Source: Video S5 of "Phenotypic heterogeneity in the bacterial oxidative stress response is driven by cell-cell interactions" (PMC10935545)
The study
The authors grow Escherichia coli in a "mother machine", a microfluidic chip of narrow dead-end growth trenches (about 25 µm long) opening onto a channel of flowing medium. They add hydrogen peroxide (H2O2) and follow single cells to learn why their responses differ.

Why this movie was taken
It is part of the experiments mixing wild-type cells with ΔoxyR cells, which lack the regulator that induces H2O2-scavenging enzymes. Two trenches are shown side by side. The right one was loaded with both strains, with a ΔoxyR cell at the closed end (the "mother cell" position); the left one's contents are not stated. Overlay of three channels: constitutive mKate2 (RFP, cell outlines), PgrxA-SCFP3 (CFP, OxyR response reporter) and MutL-mYPet (YFP, foci at DNA mismatches). The display colours and which end is open are not labelled. H2O2 (100 µM per the text) starts at 0 min on the printed clock and continues; frames run from -9 to 591 min, 3 min apart. Scale bar 5 µm.

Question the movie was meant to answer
How do the cells in each trench grow, move and change in fluorescence before and during treatment, and does this depend on which cells share the trench?

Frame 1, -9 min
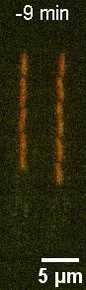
Each trench holds a single file of genetically related *E. coli* rods that grow and divide along the trench axis, so growth pushes cells toward the open end and flowing medium removes the surplus. The cell at the closed end stays put. Both files start at the same level near the clock and end unevenly at the other side, so the closed end is probably the one near the clock.

H2O2 crosses membranes readily and, with intracellular iron, generates radicals that damage DNA. In wild-type cells it oxidises OxyR, which switches on scavenging enzymes (catalase KatG, peroxidase AhpCF) and *grxA*, whose promoter drives the reporter here. ΔoxyR cells cannot mount that induction. Because scavengers also drain H2O2 from their surroundings, the mixed trench tests whether wild-type neighbours can shelter a ΔoxyR mother cell.

Nine minutes before treatment, the cells look unstressed. About four or five rods, each roughly 3–4 µm long, fill some 16 µm of the left trench and 17–18 µm of the right, with constrictions or dim gaps marking cell boundaries. The constitutive mKate2 dominates in all cells, with no obvious PgrxA induction and no distinct MutL foci resolved. The two strains therefore cannot yet be told apart; only the challenge should separate them.

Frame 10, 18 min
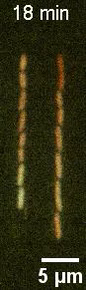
The OxyR response has switched on and separates the strains. Up to 9 min the cells look much as before; a faint rise in PgrxA reporter by 12 min is clear by 15 min, a delay that probably covers transcription, translation and SCFP3 maturation. All left-trench cells respond, so that file is probably wild type. In the right trench the cell by the clock stays mKate2-dominated while its neighbours induce, as expected of the ΔoxyR mother cell.

Induction in the left file is strongest in the two cells farthest from the clock, supporting the earlier guess about the closed end. H2O2 probably arrives there first and cells scavenge it as it diffuses inward. The right file is less graded: its outermost cell is slightly dimmer than the next one in.

Both files keep lengthening, to about 20.5 and 24.5 µm, and the growth cost also follows depth. The outermost cells slow sharply after H2O2 arrives, while cells in the inner two-thirds of each trench keep close to their earlier pace. Left cells still divide, to about 2–2.5 µm, while the ΔoxyR cell elongates to about 4.4 µm without a clear septum. A bright spot in the outermost right cell at 9 min could be a MutL focus, but it lasts a single frame.

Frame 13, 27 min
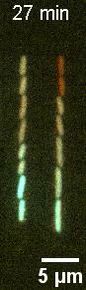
The wild-type cells keep building up their OxyR response, most strongly toward the open end. In the left trench the two outermost cells now outshine all others in PgrxA reporter, with the next two behind them. The outer cells probably meet the most H2O2 and consume part of it before it diffuses further. Depth is not the whole story: the second cell from the open end exceeds the outermost, and the two deepest cells slightly exceed those in mid-file, so individual or lineage differences probably add to the gradient.

In the right trench the weakly induced outermost cell tilts at 24 min and is gone by 27 min, probably washed out, which supports the open end lying away from the clock. Before leaving it carries a YFP-like bright patch at 21 and 24 min, which might be MutL at DNA mismatches, though no sharp focus is resolved. The file is now clearly graded too.

The ΔoxyR mother stays uninduced but reaches about 5.2 µm. From 24 min it carries a mid-cell gap as deep as the boundaries between wild-type neighbours, so it has probably divided into two cells near 2.6 µm; growth and division both continue without an OxyR response. The left file lengthens only about 7% without a clear new division, its slow growth coming mainly from the mouth.

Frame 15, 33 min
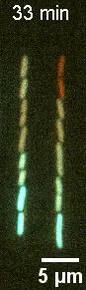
The open-end wild-type cells keep raising their OxyR response while cells deeper in the trench barely change, so the gradient steepens. The outermost right-trench cell gains most, catching up with the two brightest left-trench cells, though all three look near display saturation and cannot be ranked. The next two left-trench cells rise moderately. The deeper wild-type cells hold close to their earlier PgrxA level, probably because scavenging by outer cells keeps their H2O2 low.

Both files lengthen by about 9% in 6 min, to roughly 24.5 and 26 µm. In the left trench that is faster than over the preceding 9 min, an early hint that induced scavengers are restoring growth. The uninduced ΔoxyR pair reaches about 5.5 µm, a gain of some 6% that is too small over 6 min to be told apart from its neighbours' rate. Since treatment began it has lengthened at a pace that would double mass in under 45 min, at least as fast as the wild-type cells beside it, and the gap between its halves persists. No convincing MutL foci appear.

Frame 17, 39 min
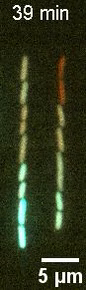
Wild-type cells keep growing and dividing under H2O2, and the right file loses its strongest responder. That highly induced outermost cell is gone by 36 min, probably pushed out and carried off by the flow. The cell behind it, already split into two daughters, becomes the new mouth pair by 39 min. These daughters brighten only modestly in PgrxA reporter, perhaps because the newly exposed cells have had only minutes to respond. In the left trench the third and fourth cells from the open end also brighten, while deeper cells stay low and one in mid-file constricts.

The left file lengthens about 7%. The remaining wild-type cells on the right gain about 10%, and the ΔoxyR pair at least as much, reaching some 6.3 µm. Growth of cells that cannot induce scavengers, at the same pace as cells that can, fits shelter by their neighbours but does not prove it. The pair stays uninduced, and the gap between its halves stays as deep as at 33 min, matching established boundaries between wild-type cells. No convincing MutL foci appear.

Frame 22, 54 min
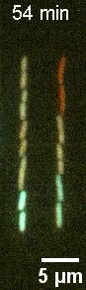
The OxyR response follows exposure: when outer wild-type cells leave, the next in line switches on more strongly. Between 45 and 48 min the right file loses its outermost pair, probably carried off by flow. The cell behind, which has constricted into two apparent daughters, then rises clearly in PgrxA reporter by 54 min. The deeper wild-type cells stay low. This supports the idea that outer cells scavenge much of the H2O2 before it reaches them.

The left file loses its two strongest responders, by 42 and 54 min. The longer-lasting one barely elongated through 51 min while cells behind it kept growing, so strong induction at the mouth probably marks real stress. Cells leave once a file reaches roughly 26 µm, as expected when growth pushes them past the trench mouth.

Cells farther in grow well: left survivors lengthen about 24% in 15 min and right wild-type cells about 30%. The uninduced ΔoxyR pair gains about 20%, reaching some 7.6 µm, consistent with shelter. Its dividing gap keeps the same depth, so its halves, now near 3.8 µm, are probably already separate cells. No convincing MutL foci appear.

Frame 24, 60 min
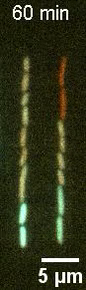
Growth continues across both files under H2O2, and the OxyR pattern holds nearly steady. No cell is lost; the left file lengthens about 8–9% in 6 min to some 25 µm and the right about 9%, a pace that would double mass in roughly 50 min. The two saturated open-end cells on the left together gain about 9%, so strong induction need not mean stalled growth, as the departed mouth cell might have suggested. On the right, the outer pair brightens only slightly in PgrxA reporter while elongating. Deeper wild-type cells stay low; growth there probably dilutes the stable SCFP3 as fast as it is made.

Division also proceeds: the deepest left cell constricts and the gap within a mid-file right pair sharpens. The uninduced ΔoxyR pair lengthens about 8–10%, to 8.4 µm, close to its neighbours and consistent with shelter. Its halves, near 4 µm each, exceed many wild-type cells and show no new septum, so their next division may lag growth. No convincing MutL foci appear.

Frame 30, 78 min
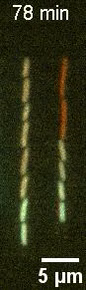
The trench mouths turn over and each newly exposed wild-type cell raises its OxyR response, repeating the earlier pattern. The left file loses its two saturated cells by 63 and 72 min, the right its induced pair by 66 and 78 min, probably to flow. The long left cell left at the mouth finishes dividing by 75 min and its daughters brighten in PgrxA reporter by 78 min, the inner one more, so exposure alone does not set the level. On the right, the outer two survivors brighten within minutes of the last loss, so their response probably began as the shield thinned.

Deeper left cells look slightly lower in reporter, probably as growth dilutes SCFP3 under reduced H2O2. The left survivors lengthen about 30% in 18 min, the right wild-type survivors about 27%, and the uninduced ΔoxyR pair about 32%, to 11 µm. Equal growth without induction strengthens the case for shelter. The ΔoxyR halves exceed 5 µm against under 3 µm in adjacent cells, so division still lags. No convincing MutL foci appear.

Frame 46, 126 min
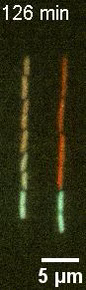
The wild-type shield is shrinking, and the ΔoxyR cells now lag. Mouth cells keep leaving, probably carried off by flow. On the right, the four wild-type cells fall to three by 93 min and two by 102 min, and by 126 min only the innermost remains, freshly divided. Its daughters brighten strongly in PgrxA reporter, as exposure would predict. That lineage nearly doubled, from 3 to over 5 µm, and deep left cells doubled in about 45 min while their reporter dimmed, consistent with low H2O2 and dilution.

The uninduced ΔoxyR pair goes from 11 to about 18 µm: some 38% by 102 min, close to its neighbour's 44%, then only 18%. Growth therefore fails as the shield drops to two cells. The half nearer the mouth stops first, near 7.6 µm by about 108 min, while the mother's half reaches 10 µm, which fits H2O2 leaking past fewer scavengers.

As elongation slows, the mother's half begins a new mid-cell septum, visible from 99 min and nearly as deep as wild-type boundaries by 126 min. The outer half forms none. These lengths probably reflect damage delaying division, perhaps through the SOS response, which is not reported here.

At 99 min an uninduced, mKate2-dominated cell or pair sits at the left mouth for one frame, probably a ΔoxyR-like stray in the flow. No convincing MutL foci appear.

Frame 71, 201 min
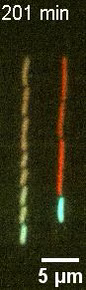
The ΔoxyR cells have almost stopped growing now that their wild-type shield is down to one or two cells. Together they lengthen only about 4% in 75 min, to some 18.5 µm, nearly all of it before 140 min. The cell nearer the mouth stays near 7.6 µm without a septum, while the mother's half levels off near 11 µm. Its mid-cell septum is as deep as boundaries between wild-type sisters from about 140 min, so it has probably divided into cells of 5–6 µm just as growth ended. Their mKate2 brightens, probably because synthesis continues without dilution by growth.

Their wild-type neighbour still doubles in roughly 50–60 min, dividing by 165 min. One outer daughter is lost by 147 min and another by 186 min, probably to flow. The arrested ΔoxyR cells leave it only the last 7 µm or so of trench, so each division soon pushes a sister out. The lone survivor's PgrxA reporter becomes the strongest in view, near display saturation, as expected with so few fellow scavengers.

The all-responding left file keeps dividing. Its bright mouth cells are gone by 165 min, and newly exposed cells then induce only moderately. This contrast fits protection scaling with the number of scavenging neighbours. No convincing MutL foci appear.

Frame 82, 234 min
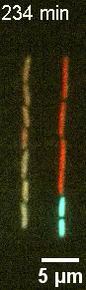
The ΔoxyR cells stay arrested, now as three rods of about 6, 5 and 7.6 µm. Their combined length holds near 18.4 µm. The gap within the mother's half, present throughout the interval, looks somewhat deeper after about 213 min, but the gap between the two older halves deepens alongside it. Already divided cells rounding or drawing apart at their poles explain this better than a new division, so nothing here shows division recovering. mKate2 in the two inner cells still rises slowly, so some synthesis probably continues.

Their wild-type neighbour lengthens from about 3.4 to 5.4 µm, doubling in roughly 50 min, and divides around 228 min. Both daughters remain near display saturation in PgrxA reporter, so maximal induction is compatible with fast growth. The two cells may be too few to protect those behind them, or the ΔoxyR cells may carry lasting damage.

The left file sheds mouth cells by 207, 213, 222 and 234 min while growing at a similar pace. Its successive mouth cells carry less reporter, probably because they inherit scavengers and settle at a lower, adapted response. No convincing MutL foci appear.

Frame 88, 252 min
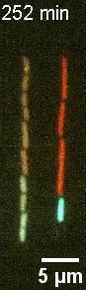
The mixed trench is down to one wild-type cell, and its three ΔoxyR cells remain arrested at about 18 µm combined. The outer wild-type sister is gone by 243 min, probably carried off by flow. The survivor stays near display saturation in PgrxA reporter, so any further response to losing its sister would be hidden. It lengthens about 20% in 18 min, to 3.2 µm, so it keeps growing, though over this short stretch more slowly than the left file.

The left file still grows at a pace that would double mass in about 50 min. It sheds its mouth cell by 246 min, and the newly exposed cell then gains PgrxA signal modestly. The boundary between higher and lower reporter moves outward with the cells. Stable SCFP3 inherited within lineages therefore probably shapes the gradient alongside current exposure.

A compact bright spot appears in the deepest left cell at 246 min and again, nearer its mouth-side pole, at 252 min. It is probably a MutL focus, which would mark a DNA mismatch even in this well-sheltered cell, although two sightings cannot exclude clumped fusion protein.

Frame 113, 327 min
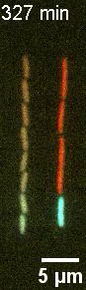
The wild-type cell next to the ΔoxyR cells keeps proliferating, but it cannot rescue them. It grows from about 3.2 µm and splits visibly by 276 min. The pair reaches 5.7 µm by 297 min, and the outer daughter is gone by 300 min, probably carried off by flow. The inner one lengthens from about 2.7 to 4 µm by 327 min. Both stretches imply doubling in roughly 45–55 min, so near-saturated PgrxA induction is compatible with rapid growth.

The three ΔoxyR cells stay near 18 µm combined and do not divide. The gap between the middle and outer cells slowly widens, while the mother begins to shorten slightly. They keep their outlines and mKate2, so they have not visibly lysed, though viability is unknown.

The left file keeps shedding and replacing mouth cells. By 327 min its mouth cells carry less reporter than those at 276 min, fitting dilution and a milder, shared response.

The compact spot in the deepest left cell persists in most frames from 255 to 270 min, reappears at 282 min and again at 300–303 min, moving with that cell's mouth-side end. It is probably one lasting MutL focus; related work with MutL-mYPet likewise counts a focus persisting over several 3-min frames as a single mismatch event (PMC8643705). So long a stay near a pole could also mean aggregated fusion protein.

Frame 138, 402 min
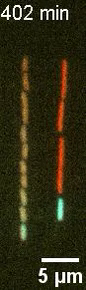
The wild-type cell bordering the ΔoxyR cells acts as a renewing but very thin shield. It is split by 339 min and its outer daughter is gone by 351 min. The remaining daughter grows from about 3 to a combined 5.3 µm and is divided by 390 min, and the outer cell of that pair is gone by 393 min, both losses probably to flow. Doubling takes roughly 45 min, and the PgrxA reporter starts to fall visibly by 402 min. Dilution by this faster growth or a lower inner H2O2 could explain the drop.

The three ΔoxyR cells stay near 18 µm with no new division, the mother having shortened slightly to about 5.3 µm. Having not resumed after hours behind this lineage, they probably carry lasting damage or still receive too much H2O2; this movie cannot separate the two.

In the left file, a mid-file lineage brightens from about 333 min, with a sharp boundary to its low-reporter inner neighbours. It is carried outward and one member outshines the cells beyond it at 363 min, reaching the mouth by 378 min as the strongest left responder before leaving. Inherited or individual differences therefore add to exposure. The low-reporter deep cells expand behind it, and by 402 min only the mouth cell stands out clearly. No convincing MutL foci appear.

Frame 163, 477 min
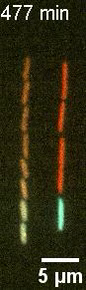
The wild-type lineage on the right renews itself once more, while the three ΔoxyR cells behind it stay arrested. The wild-type cell is split by 426 min and the pair reaches 5.3 µm by 441 min. The outer daughter is gone by 444 min, probably to flow, and the inner one lengthens to about 4.2 µm by 477 min without a clear new division. Doubling still takes roughly 45–50 min. Its PgrxA reporter has dropped clearly below the earlier near-saturated level and then levels off, still the strongest in view; a lone cell can therefore adapt partly, probably as scavengers accumulate and growth dilutes SCFP3.

The ΔoxyR cells neither elongate nor divide, but keep their outlines and mKate2. They have shrunk slightly, to about 17.5 µm combined, and the mother has drawn back from the closed end.

The left file repeatedly loses mouth cells, including its strongest responder by 414 min. A sharp boundary between low- and higher-reporter cells moves outward at the pace of growth, supporting lineage inheritance of stable SCFP3 over position alone.

A compact spot in the third cell from the mouth at 453 min recurs at 459 and 462 min, travelling with that cell, which then shows a diffuse YFP-like glow at 465–468 min. It is probably a MutL focus, though its fate as the glow spreads is unclear.

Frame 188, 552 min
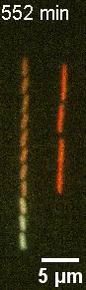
The right trench has lost its last wild-type cell, leaving the three ΔoxyR cells without a scavenging neighbour. That lineage renewed once more: it was splitting at about 5.3 µm by 489 min, and its outer daughter was gone by 495 min, probably to flow. The inner daughter then grew from about 3.3 to 6 µm by 540 min, a doubling time near 45 min. Its PgrxA reporter, which had eased, rose again from about 510 min, and no septum was visible although earlier pairs had split by 5.3 µm. Renewed stress may have delayed its division. It was gone by 543 min, probably washed out whole. Losing an undivided cell leaves no inner daughter to continue the shield.

The ΔoxyR cells stay arrested and uninduced at about 17.3 µm combined. They have not visibly lysed, but they have been alone for only some 10 min.

The left file loses its bright mouth cell by 501 min. Its replacements start with moderate PgrxA, and by 552 min the outer three cells are brighter again, as exposure predicts. The deepest cells now show no more reporter than before treatment, as expected if the file's shared scavenging has removed most of the H2O2 reaching them. No convincing MutL foci appear.

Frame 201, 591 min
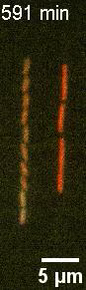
The left file keeps proliferating and replacing its mouth cells, while the three ΔoxyR cells, now alone for at least 48 min, neither grow, divide nor induce PgrxA. The left cells still grow at a pace that doubles mass in about 45–50 min, and the file shortens to some 22 µm only because mouth cells leave faster, probably to flow. All three cells that were bright at 552 min are gone by about 567 min. Their replacements brighten only moderately in PgrxA reporter before leaving, and by 591 min the outer two are again mildly brighter. Cells deep in the file remain at the pre-treatment reporter level. This fits low inherited reporter and scavenging shared among many neighbours.

The ΔoxyR cells keep their outlines and mKate2 at about 17.2 µm combined. Over the hours since they stopped growing, the mother has shortened by roughly 15% and drawn back from the closed end, the opposite of growth. Because they were already arrested, losing the last wild-type cell reveals no extra harm; viability remains unknown. Across the movie, ΔoxyR growth matched wild type behind several scavengers and failed as these left, supporting cross-protection, though one mixed trench cannot prove it. No convincing MutL foci appear.

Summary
*E. coli* cells detect H2O2 through OxyR, induce scavengers and lower the peroxide reaching cells deeper in the trench. Before treatment all cells look alike. By 15–18 min the presumed wild-type cells switch on PgrxA while the mother cell at the closed end of the right trench, presumably ΔoxyR, does not. By 39 min induction is strongest near the open end, where H2O2 probably enters, and growth has slowed most there.

The left file keeps growing, doubling in about 45–50 min, and the reporter in its deepest cells falls back to the pre-treatment level by about 480 min, as expected from shared scavenging and dilution. On the right, the ΔoxyR cells divide once by about 30 min and lengthen almost as fast as wild type until about 100 min, then slow as their neighbours leave, probably in the flow. By 126 min they reach about 18 µm behind one freshly divided wild-type lineage. The mother's half has meanwhile begun a septum (from 99 min), giving three cells that stay arrested and shrink slightly, to about 17 µm. The bordering lineage stays strongly induced, easing partly between about 390 and 480 min, and doubles in 45–60 min until it is lost by 543 min.

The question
The movie answers this partly. Growth, displacement and reporter changes in each trench are clear. Wild-type cells induce most near the mouth (39 min), and the all-responding left file adapts and proliferates (126–591 min). The uninduced ΔoxyR cells match wild-type growth behind several scavengers (60–78 min), slow as these fall to two and then one lineage (102–126 min) and stay arrested (from about 140 min). The lone wild-type lineage remains highly induced at 327 min, while the larger left file shows far less reporter.

This supports dependence on trench-mates, but strain identities are inferred, cumulative damage could also explain the arrest, and this movie has no all-ΔoxyR trench or replicate. A few probable MutL foci appear, the clearest in left-trench cells at 246–303 and 453–462 min; they are too rare to compare trenches.

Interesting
1. Sheltered ΔoxyR cells may undermine their own protection. Between 78 and 126 min they elongate from 11 to about 18 µm, filling most of a trench that holds about 26 µm of cells and leaving room for one wild-type lineage. I am confident in the displacement, less in its causal role. Longer trenches, or wild-type cells at the closed end, would test it.

2. Division falls behind in ΔoxyR cells as their shield thins. The pair split at about 5 µm around 24–30 min, but the mother's half starts its next septum only near 7 µm, at 99 min just as growth begins to fail, and the outer half stops at 7.6 µm with none. SOS-delayed septation could explain this; the timing is fairly clear, the mechanism a guess. An SOS reporter, labelled FtsZ and a *sulA* deletion would test it.

3. PgrxA level reflects both history and exposure. In the left file, boundaries between higher and lower reporter move outward with growing lineages (252, 333–378, 477 min). Inherited SCFP3 is very likely; inherited protection is uncertain. A destabilised reporter, tagged AhpC or KatG and H2O2 removal and re-exposure would separate them.

